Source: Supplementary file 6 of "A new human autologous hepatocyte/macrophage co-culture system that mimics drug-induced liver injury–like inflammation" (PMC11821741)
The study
The authors culture primary human hepatocytes either with hepatic macrophages from the same liver sample (CoC1) or with M0 macrophages made from the THP1 monocyte line (CoC2), at four hepatocytes to one macrophage, and test how the cultures respond to drugs that can injure the liver.

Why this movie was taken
Time-lapse films were made to describe the shape and behaviour of cells in the co-cultures. The caption gives only the file number and the text does not cite this file, so it is unsure which co-culture, donor or treatment it shows; an untreated co-culture is likely. It is a small, single-panel greyscale transmitted-light view (172 by 209 pixels, 61 frames), apparently without fluorescent markers. A yellow circle marks a region of interest; the paper does not say what is inside it. Frame interval and scale are not given.

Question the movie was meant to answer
Not stated; probably, how do the cells or structures in and around the circled region look and behave over time?

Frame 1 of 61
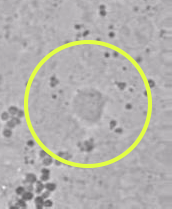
The system is a liver co-culture in which primary human hepatocytes, the metabolic cells that take up and transform drugs and store fat, share a dish with macrophages at about four to one. In liver, macrophages clear debris and signal to hepatocytes through cytokines, so injury by a drug can depend on both cells. The film probably asks how these cells and their contents behave over time, most likely without treatment.

At the start, the circled region probably lies within the flat, thin cytoplasm of a hepatocyte. Its centre holds a smooth, low-contrast body with one flattened side, several times wider than most of the dark spheres around it. It is darker inside, with a pale halo outside. In sister films of this study, cell margins look like this at the same droplet contrast, whereas nuclei are paler than their surroundings. A thin spread cell, or a lobe overlapping the layer, is therefore my first guess; a nucleus, fluid vacuole or gap fits less well, unless the body lies at another height.

The dark, sharply rounded spheres are probably lipid droplets, which refract light strongly and are common in human donor hepatocytes. They sit singly or in small groups around the central body, while larger ones pack into clusters just outside the circle, perhaps in a fattier part of the cell or in a neighbour. Lysosomes or engulfed debris remain possible. No cell borders are clear, and nothing here shows blebbing or breakdown.

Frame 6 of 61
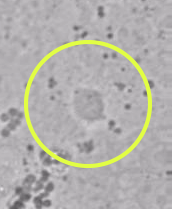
A motile cell, probably a macrophage, has come into view and is crawling across the hepatocyte layer. Its grainy, highly refractile body first appears beside the large droplet cluster, lies fully next to it a frame later, then loosens into a thinner, speckled shape and reaches the droplets at the circle's lower edge. This changing outline and steady advance fit actin-driven crawling, and the bright grains are probably vesicles or phagosomes. The droplets it meets largely keep their arrangement, so it seems to pass over or under the hepatocyte; uptake is not shown.

The central body stays in place but reshapes: its side is indented, briefly bulges, rounds up by frames 3 and 4, then grows a small corner. Its area stays the same within a few per cent, so its margin pushes out in one place as it draws in at another. Such quick remodelling at constant area favours a thin spread cell or lobe with an active edge, and weakens a nucleus further, although a nucleus pushed by its cytoskeleton remains possible. The surrounding droplets barely rearrange, so the host cytoplasm appears stable.

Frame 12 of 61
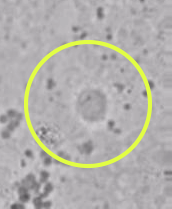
The probable macrophage has crossed the droplets at the circle's lower edge and left them behind, which supports passage over or under the hepatocyte rather than uptake. It gathers over them at frame 7, loosens at frame 8, and is clear of them by frame 9. It then slows, drifting sideways over droplet-poor cytoplasm without heading for the central body. Its grains rearrange in every frame, so its vesicles are probably being stirred as its actin cortex reshapes, even while its net travel is small. This stop-and-go pattern suits a searching macrophage, but nothing here identifies a target. A few nearby droplets shift slightly, perhaps nudged as it passes.

The central body keeps its corner through frame 8, then loses it and becomes a smooth disc by frame 12, after a small shift relative to the droplets. Relaxing tension would round a nucleus, a vacuole or a retracting cell alike. The small dark spot inside could be a nucleolus, which keeps the nucleus reading open, or a granule.

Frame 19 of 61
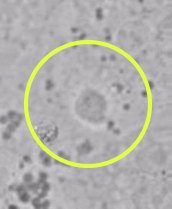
The probable macrophage has stopped travelling but remains active, so the slowing I noted has become a real pause. It holds its place over the droplet-poor cytoplasm while its grains are reshuffled in every frame. From about frame 17 its body looks more compact, and a dark, curved edge forms on the side facing the central body. That edge is probably a folded or thickened margin built by cortical actin. It could come before a new move, but no advance or contact with the central body follows yet, and no droplet is taken up.

The central body leaves its round state, stretching obliquely by frames 15 to 17, then broadening with a blunt corner at frame 19. Nearby droplets hardly move, so the forces seem local to the body or its immediate surroundings. Its dark spot stays on the same side through these changes, which suits a nucleolus in a pliable nucleus but also a granule in a thin cell.

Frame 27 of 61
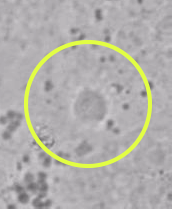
The probable macrophage ends its pause by reorganising and backing away from the central body, so the dark edge I noted was not the front of an advance toward it. That edge persists at frame 20 and is gone by frame 22, when the cell narrows and shifts toward the circle's border. By frames 23 and 24 part of it extends past the border, and by frames 26 and 27 it has spread into a looser ring of grains with a new dark rim nearer the lower droplets. Loss of one cortical fold and spreading elsewhere suggest that its actin has repolarised, as in a searching cell. The droplets stay in place, so uptake is still not shown.

The central body is notched on one side at frame 22, then broadens into a rounder shape with a flatter lower margin. Its dark spot fades by frames 26 and 27, which weakens the nucleolus reading somewhat, although a focus change or rotation could also hide it.

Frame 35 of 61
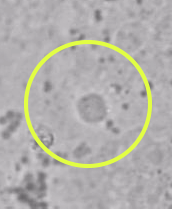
The probable macrophage stays near the circle's border and draws its loose ring of grains into a more compact body. From about frame 30 a dark, curved margin builds on the side facing the central body and sharpens by frames 34 and 35, so cortical actin has probably gathered there again. The cell still does not advance. An earlier margin like this vanished without a move, so it is a poor predictor of direction.

The central body is ragged at frame 28 and keeps its full area through frame 33. At frame 34 it loses about a tenth in a single step and becomes smoother, with a brief taper toward the neighbouring droplet pair, then is a compact disc at frame 35. This is its first lasting loss of area, and retraction of a thin cell or lobe would explain it best. A dark spot reappears near its edge, so its earlier fading was not permanent loss.

Beyond the droplet pair, the neighbouring cytoplasm and its small droplets have been sliding slowly toward the circle, by about a quarter of the body's width since the start, so the layer is being pulled or is creeping sideways. The large droplet cluster outside the circle looks blurred as focus drifts, which cannot be read as packing or fusion.

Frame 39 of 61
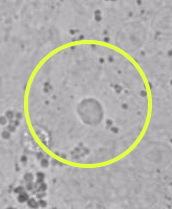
The hepatocyte's lipid stores prove to be many separate droplets, as the plane of focus shifts from about frame 37 and sharpens them all together. The patch at the circle's lower edge resolves into a cluster of small spheres, and the large outside cluster into distinct ones, with neither clear fusion nor uptake.

The probable macrophage stays put but looks broader and rounder, with bright grains inside a thin rim by frames 38 and 39. Some spreading is likely, but its dark margin fades with the refocus, so I trust actin gathering there less.

The central body goes on shrinking while it changes shape: it grows a corner away from the droplet pair, pointed at frame 38, then draws in to a smooth oval with about 30 per cent less area than at the start. The loss began before the refocus and nearby droplets hold still, so focus alone does not explain it. Its dark margin and pale halo sharpen together without reversing, again like a cell edge. Faint rounded outlines with central spots outside the circle are probably hepatocyte nuclei; the body's stronger edge and mobility differ, favouring a retracting thin cell or lobe.

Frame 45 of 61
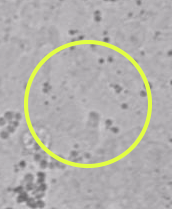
The central body is collapsing, and this is the clearest change so far. Its slow loss speeds up from frame 39, and by frame 45 only a small, blunt block is left, with roughly a quarter of its early area. Its margin draws in mainly from the side away from the droplet pair, while its lower end stays nearly in place. The nearby droplets stay put and in reasonable focus, so defocus alone cannot explain it.

From about frame 42 a new faint margin, dark on one side and pale on the other, runs from the block toward the droplets at the circle's lower edge, and it already edges away from the droplet pair. The block therefore seems to sit on the border of a thin sheet, so a retracting thin cell, or a shrinking overlap between two cells, fits best. A nucleus is unlikely. A bile-canaliculus-like lumen squeezed by actomyosin is a weaker alternative: such canaliculi open and close every 20 to 30 minutes in other human hepatocyte cultures [PMC4867683], but this body's contrast suggests added material rather than fluid.

The droplets at the circle's lower edge spread apart around frames 41 to 42, probably pulled by local cytoskeletal forces; fusion is not established. The probable macrophage stays put as a rounded cell whose grains keep rearranging, without touching the body, so it does not appear to be engulfing it.

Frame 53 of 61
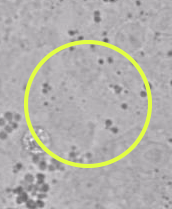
The central body finishes its collapse and almost disappears, and a thin cell margin is left withdrawing across the site. The body shrinks to about a tenth of its early area through frame 49, then only a faint streak remains, which lies along that margin. The margin, dark on the side toward the probable macrophage and pale on the side toward the droplet pair, moves steadily away from the pair, by roughly a quarter of the body's early width since frame 43. Nearby droplets remain sharp and in place, so this is real movement rather than defocus. In the sister films a cell's own side of its edge is the darker one, so a thin sheet is probably retracting, perhaps the same cell as the body; a neighbour advancing beneath it could look alike. An emptied vacuole would not explain the moving edge. No debris or blebbing points to cell death.

The probable macrophage stays rounded and never reaches the site, so it did not engulf the body. Its grains keep moving and by frame 50 lie mostly on the side away from that site, suggesting an uneven vesicle distribution, though sharper focus exaggerates their brightness.

Outside the circle, rounded outlines with central spots become clearer, supporting hepatocyte nuclei with nucleoli. The lipid stores barely change.

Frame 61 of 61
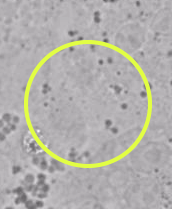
The central body does not reappear, but its site is not at rest: the thin margin that crosses it keeps withdrawing. By frame 61 this edge has moved away from the droplet pair by about half of the body's early width since frame 43, at a nearly even pace, toward the side where the probable macrophage sits. The faint streak has gone with it rather than fading in place, leaving almost featureless cytoplasm beside the pair, which stays sharp and still. Slow, one-way movement fits retraction of a thin cell or of its overlap with a neighbour, or a neighbour's advance. It does not fit a cycling canaliculus, though the film may end too soon to show refilling.

The probable macrophage stays rounded beside the lower droplets and does not travel, but its interior is still active. Its grains are sparse on the side facing the site through frame 56, then gather by frame 61 into a tighter ring around a dark centre, probably through vesicle transport; sharper focus may add contrast.

The hepatocytes keep their droplets and nucleus-like outlines, without blebbing or breakdown. The film therefore ends with a body lost and a thin margin still moving through an otherwise intact layer, with no visible macrophage uptake.

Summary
Hepatocytes form a thin layer that stores fat, probably seen here as dark lipid droplets, while macrophages survey it and can clear debris. Frame times are unknown, so I give frame numbers. A probable macrophage crosses the droplets at the circle's lower edge (frames 5 to 9). It then largely stays near the circle's border, reorganising its grains, and becomes a rounded cell by frame 45. It never visibly takes up a droplet or reaches the central body.

The central body fluctuates between angular and round shapes at nearly constant area through frame 33. It loses about a tenth at frame 34, shrinks further, and collapses from about frame 39 to a quarter of its early area at frame 45 and a faint streak by frame 53. From about frame 42 a thin margin, running from the body toward the lower droplets, withdraws from the droplet pair and moves by about half of the body's early width by frame 61. Nearby droplets stay sharp, so the loss is real. The best reading is a thin cell, or an overlap between thin cells, that retracts. The hepatocytes show no blebbing or breakdown.

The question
The movie answers the probable question partly. It clearly describes behaviour: the circled body reshapes repeatedly (frames 1 to 33), then shrinks and disappears without visible macrophage contact (frames 34 to 53), and a thin margin goes on withdrawing while the hepatocyte layer survives. A grainy cell moves in early, then pauses with an active interior (frames 5 to 61).

It does not establish identity. In sister films of this study, cell margins share the body's dark interior and pale halo, while nuclei show the reverse. This favours a thin cell or overlap over a nucleus, fluid vacuole, lumen or gap, but cannot settle it, because height also affects contrast. The macrophage and lipid identities are also inferred. With no matched control, scale or known treatment, the film cannot show whether macrophages influence the retraction or whether a drug is involved.

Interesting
First, the body reshapes for half of the film before it shrinks, and its loss gives way to a moving margin. An active edge that finally lets go and retracts could do this. I am sure of the shape changes and the moving margin but unsure of the cause. Labelled membrane and actin, with confocal height sections, would separate a thin cell from an overlap; a canalicular dye such as CDFDA would test a lumen, and myosin or ROCK inhibition would test contraction.

Second, the layer deforms slowly. Droplets above the body approach the pair beside it by roughly a tenth, mostly before frame 35, while droplets on its two sides separate by about one twentieth. Beyond the pair, neighbouring cytoplasm slides toward the circle by about a third of the body's width, mostly before frame 45. Tension or creeping within the layer may help displace the body. Confidence is good for the movement and low for the link; droplet tracking, traction microscopy and local laser cuts could test it.

Third, the probable macrophage changes from crawling to a rounded, stationary state with active grains. It may be adhering, digesting cargo or becoming stressed. The change is fairly clear, but its meaning is uncertain and focus affects grain contrast. CD68, lysosome and viability dyes, with longer tracking, would help.

